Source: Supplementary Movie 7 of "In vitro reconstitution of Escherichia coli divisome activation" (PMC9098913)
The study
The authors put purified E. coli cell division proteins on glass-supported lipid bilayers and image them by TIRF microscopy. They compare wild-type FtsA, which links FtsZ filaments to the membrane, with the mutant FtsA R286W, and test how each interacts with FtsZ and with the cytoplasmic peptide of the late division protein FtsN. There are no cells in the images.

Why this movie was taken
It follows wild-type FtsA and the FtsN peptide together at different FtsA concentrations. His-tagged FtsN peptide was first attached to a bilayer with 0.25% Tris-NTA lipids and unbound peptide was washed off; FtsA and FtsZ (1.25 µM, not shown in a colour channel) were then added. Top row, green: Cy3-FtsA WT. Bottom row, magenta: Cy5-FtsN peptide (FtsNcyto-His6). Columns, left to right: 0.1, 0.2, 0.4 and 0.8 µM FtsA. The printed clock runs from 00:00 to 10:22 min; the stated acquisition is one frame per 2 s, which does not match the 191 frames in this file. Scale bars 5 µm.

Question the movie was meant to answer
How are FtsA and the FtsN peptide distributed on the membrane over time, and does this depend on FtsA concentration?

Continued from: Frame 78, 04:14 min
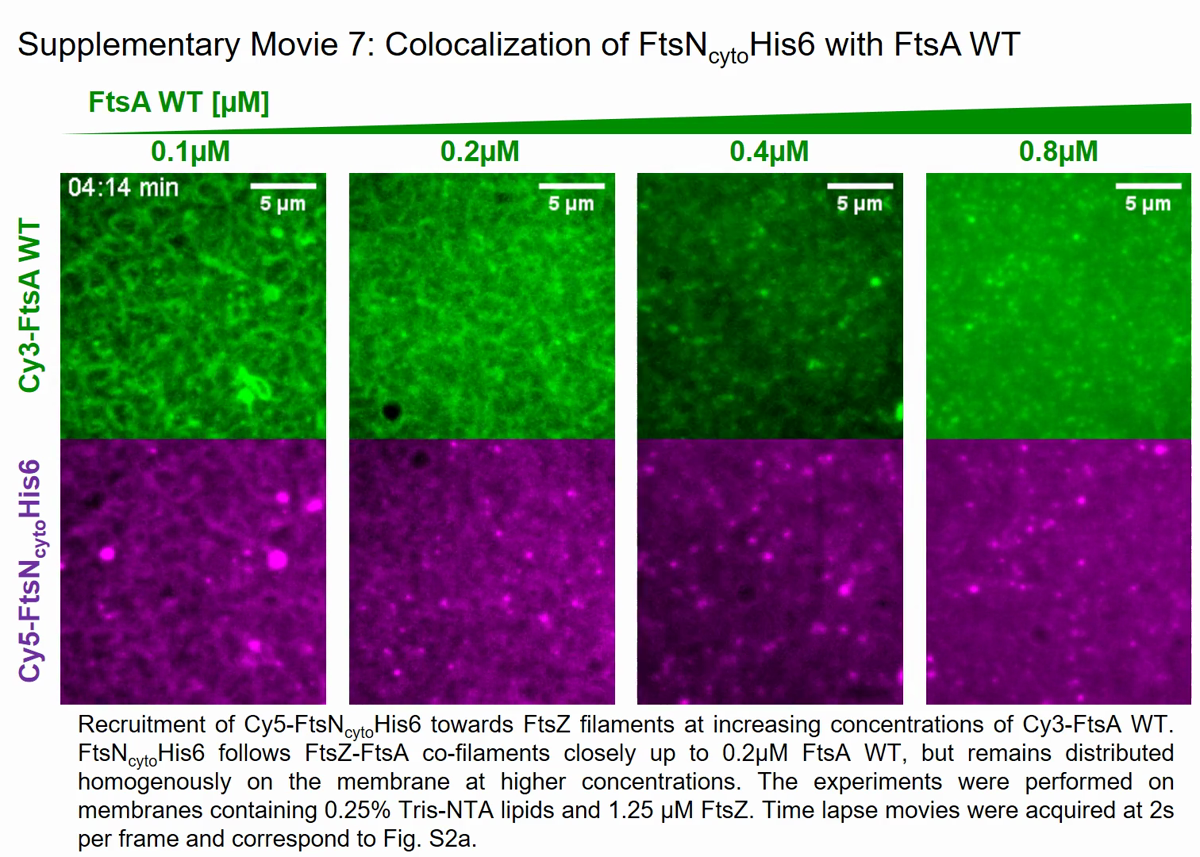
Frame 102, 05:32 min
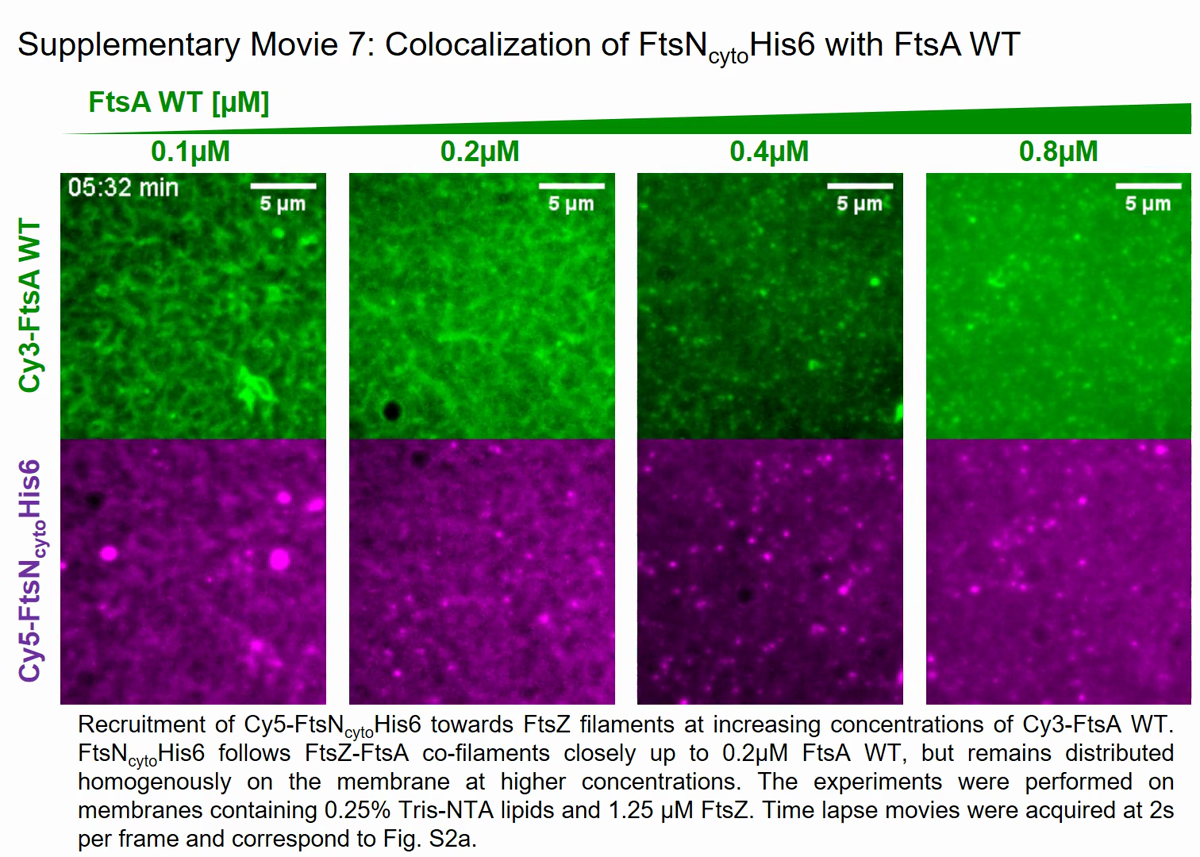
At 0.2 µM, some FtsZ–FtsA co-filaments are gathering into a longer bundle. The fine FtsA mesh gradually gains extended strands, including a nearly straight one several micrometres long that builds from about 04:10, is clear by about 04:52 and is strongest near the end, while the peptide's fixed spots do not move. Filaments probably align and associate laterally as they turn over, since a bundle has more contacts holding it together than a single filament. A peptide band rises along the same line over the same period, direct support for transient binding to filament-held FtsA.

At 0.1 µM, turnover continues: the longer strand seen at 04:06 disperses and FtsA forms shorter, knotted arcs, with the looped patch still in place. The fixed peptide deposits look about 10% broader, so slow defocus probably adds to the knotted look and to the threads' loss of contrast. Threads and strands still coincide.

At 0.4 µM, FtsA puncta and peptide spots stay sharp without a network or peptide threads. At 0.8 µM, both proteins remain largely even, apart from a small FtsA patch that becomes about a third brighter where a peptide spot already lies.

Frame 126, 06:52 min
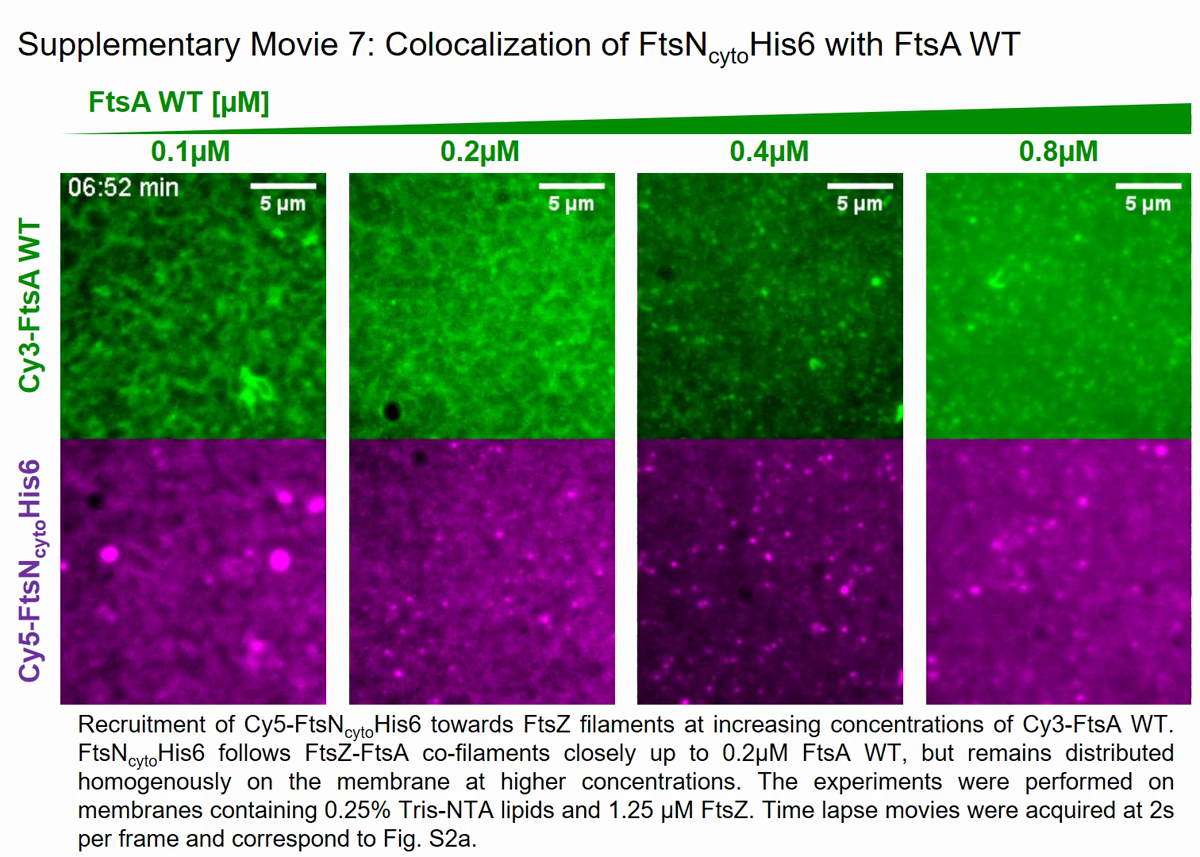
At 0.2 µM, FtsZ–FtsA bundling proves reversible, and the peptide leaves with the bundle. The long, straight FtsA strand remains visible to about 05:58, then fades into the surrounding fine mesh, and the peptide band along it fades to background by the end while the fixed peptide spots stay put. Its filaments probably shortened, separated or exchanged subunits faster than lateral contacts could hold them together. A peptide line that appears and disappears with its FtsA strand fits transient binding well.

At 0.1 µM, the network is again largely replaced: FtsA's short, knotted arcs and small loops regroup into longer, sweeping strands by 06:52, although the fixed deposits keep broadening, so defocus smooths the picture. The peptide's low-contrast threads keep changing with the FtsA network (correlation about 0.75), while its deposits and the looped FtsA patch stay in place. Together these fields suggest continuous remodelling without a settled architecture.

At 0.4 µM, FtsA and peptide stay scattered in fixed spots, with no network or peptide threads. At 0.8 µM, both stay largely even, but the small FtsA patch and the peptide on it brighten together, as in a growing mixed deposit.

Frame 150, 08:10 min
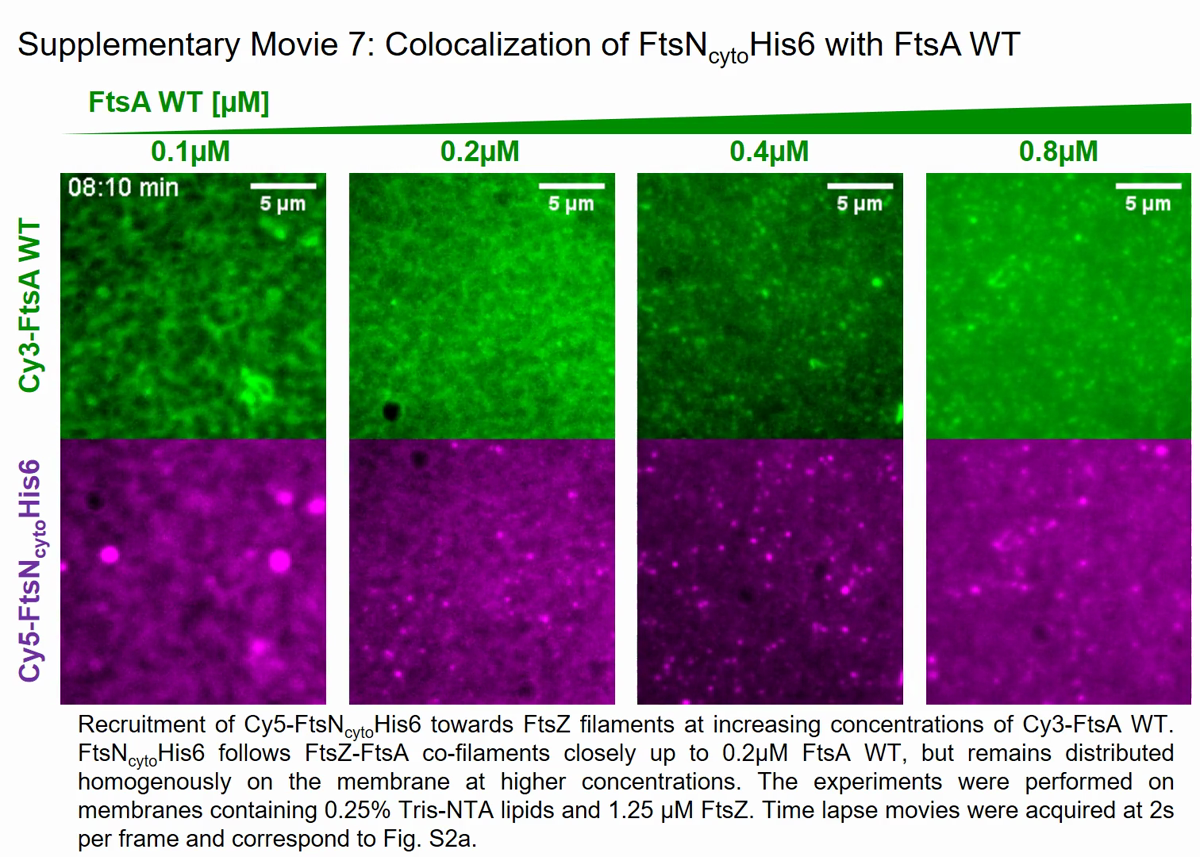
At 0.1 µM, FtsZ–FtsA co-filaments keep remodelling. Over these 78 s, FtsA's sweeping strands gradually give way to other curved arcs, and a ring-like loop 2–3 µm across is distinct near the looped patch by 08:10. Curved filaments probably regroup as their subunits exchange, while the patch itself stays almost unchanged. The fixed peptide deposits now look about a third broader than at 01:24, so much of the thick, knotted look is probably blur. The mobile peptide re-patterns with the strands (correlation about 0.7) and shows a faint arc along part of the loop; a missing remainder would be hard to see through this defocus.

At 0.2 µM, the FtsA mesh becomes finer and more even, with fewer distinct strands. The peptide spots keep their size, so focus is not the cause, and average FtsA brightness is steady, so bleaching is not evident; bundles probably dispersed into smaller filaments. The peptide still follows the mesh, but less tightly than before.

At 0.4 and 0.8 µM, no network or peptide threads form. At 0.8 µM, the small FtsA patch and the peptide spot on it hold until about 08:05, then the FtsA starts to fade.

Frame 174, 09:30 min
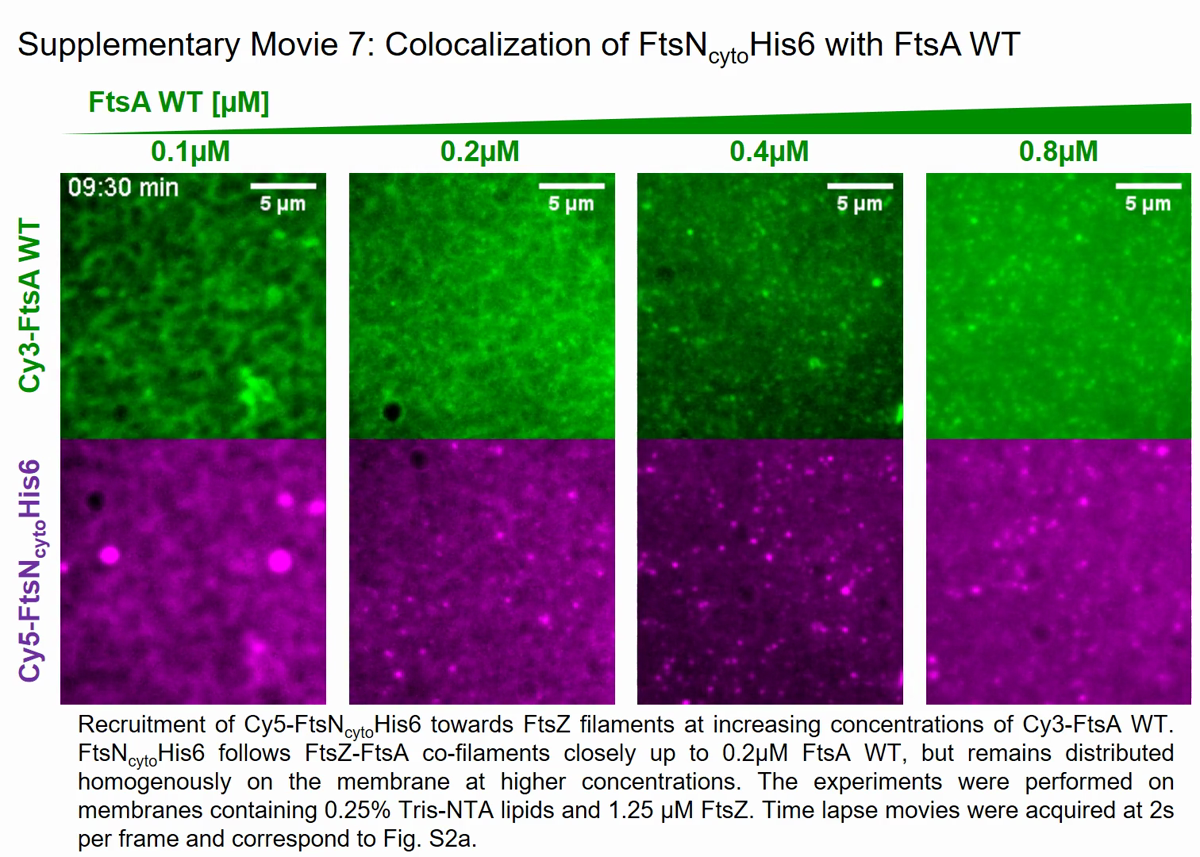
At 0.1 µM, FtsZ–FtsA co-filaments go through another round of remodelling. Over these 80 s the ring near the looped patch breaks into pieces, and FtsA forms other longer, curved strands, so that ring was a passing arrangement of curved filaments. The patch stays anchored, and its more ragged outline is probably due to focus. The mobile peptide looks more even by the end, but its fixed deposits have broadened as well and what threads remain still coincide with FtsA strands (correlation about 0.7). Defocus therefore explains the loss of contrast better than peptide release.

At 0.2 µM, FtsA keeps its fine mesh with local rearrangement, and the peptide follows it more loosely than in the first minutes.

At 0.4 µM, neither protein reorganises. At 0.8 µM, the small FtsA patch loses its extended part within about 10 s of 08:10, leaving a single punctum among unchanged neighbours. The peptide on it dims at the same time, so a mixed deposit probably broke up or partly left the membrane, taking both proteins with it.

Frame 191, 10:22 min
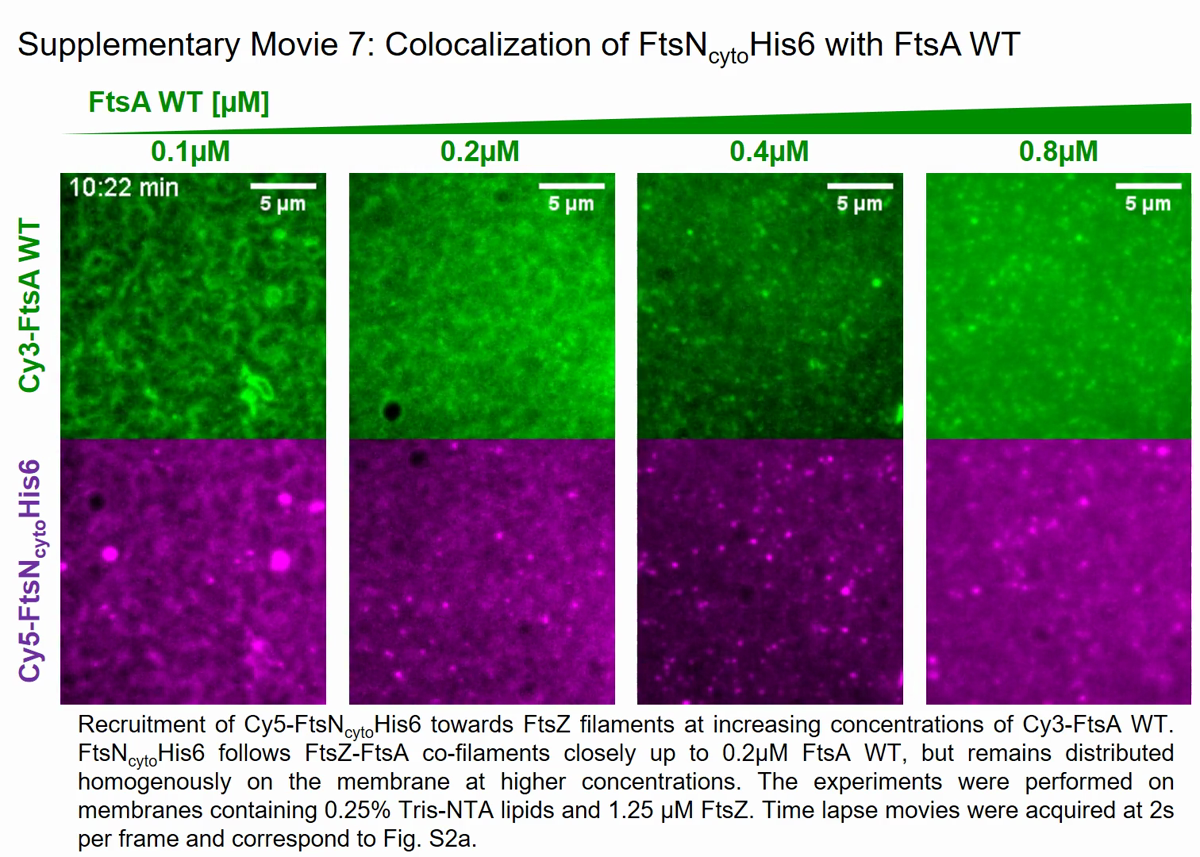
At 0.1 µM, FtsZ–FtsA co-filaments form a network of thin, curved strands and loops, and the mobile peptide shows fine threads on the same strands (correlation about 0.8). Both patterns sharpen together between about 10:00 and 10:06, while the peptide deposits shrink to tighter spots in place and small new-looking spots resolve. That points to returning focus rather than sudden assembly or binding, although FtsA strands also rearrange somewhat. Some of the thick, knotted FtsA arcs of the preceding minutes were therefore blurred thin strands. A large FtsA arc beside the anchored patch has a matching peptide arc, and the patch again shows its clear loop.

At 0.2 µM, FtsA keeps a fine, low-contrast mesh that the peptide follows only moderately (about 0.5). At 0.4 and 0.8 µM, neither protein forms a network; FtsA there keeps much of its original arrangement of puncta. Peptide patterning thus accompanies visible co-filaments, closest at the lowest FtsA level. FtsZ is unlabelled here, but companion recordings show it still forming filament networks at 0.4 and 0.8 µM FtsA. Excess membrane-bound FtsA probably sits largely outside those filaments and binds peptide everywhere.

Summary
FtsZ filaments reach the bilayer through FtsA, which binds lipid by an amphipathic helix. The lipid-held FtsN peptide should diffuse until it meets FtsA. At 00:00, FtsA and peptide were mostly diffuse, with fixed spots that mostly held both proteins. Focus was then lost, so assembly probably happened unseen. At 0.2 µM, an FtsA mesh, read as FtsZ–FtsA co-filaments, resolved by 00:36–00:46; at 0.1 µM, one appeared by 01:02. The peptide followed the strands from those times on. Both patterns kept changing until 10:22, losing about half their resemblance to themselves in roughly a minute, probably as filaments exchanged subunits and regrouped. At 0.1 µM, slow defocus until 10:00 exaggerated the apparent coarsening. At 0.2 µM, a long strand built up by 04:52 and dispersed after 05:58, gaining and losing peptide with its FtsA. At 0.4 and 0.8 µM, FtsA stayed diffuse or punctate, much of its pattern lasted minutes, and the peptide formed no threads. Treadmilling is known from other work; its direction and speed were not followed here.

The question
The movie answers it well. With a constant channel offset of about 0.4 µm removed, peptide and FtsA patterns coincide at 0.1 µM (correlation 0.7–0.8) and 0.2 µM (about 0.7, falling to 0.5). Their moment-to-moment changes coincide too: 0.45–0.67 at 0.1 µM, 0.56 falling to about 0.25 at 0.2 µM, under 0.2 at 0.4 µM and 0.14 or less at 0.8 µM, against zero at mismatched times. This supports the printed caption up to 0.2 µM, with the tightest match at 0.1 µM. At 0.4 and 0.8 µM, the two share mainly fixed spots (04:14, 10:22). The fraction bound and the binding strength stay unknown, because display scaling is unknown; FtsZ is unseen here.

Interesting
First, FtsA shows no network at 0.4–0.8 µM, even in focus, yet companion recordings with labelled FtsZ show dense, changing filaments at the same FtsA levels. FtsA, and with it the peptide, therefore seems to lose its tie to the filaments. Elsewhere, FtsA forms minirings on lipid (PMC5508204), so a slow FtsA layer may cover the membrane and bind peptide everywhere. I am sure of the pattern, unsure of the cause. FRAP of FtsA beside labelled FtsZ, and AFM, would test it.

Second, the 0.2 µM mesh loses contrast after about 05:30, and its peptide match weakens throughout, while peptide spots stay equally sharp and average FtsA brightness holds. Bundles may disperse as GTP runs down, or FtsA may accumulate between them. Confidence is fair for the change, low for its cause. GTP regeneration and labelled FtsZ would test this.

Third, the FtsA patch at 0.1 µM has a looped outline in both proteins from 00:00 and keeps it until 10:22 while surrounding strands are replaced. It may be a mixed aggregate or membrane defect. Its persistence is clear; its nature is a guess. FRAP and a lipid dye would help.

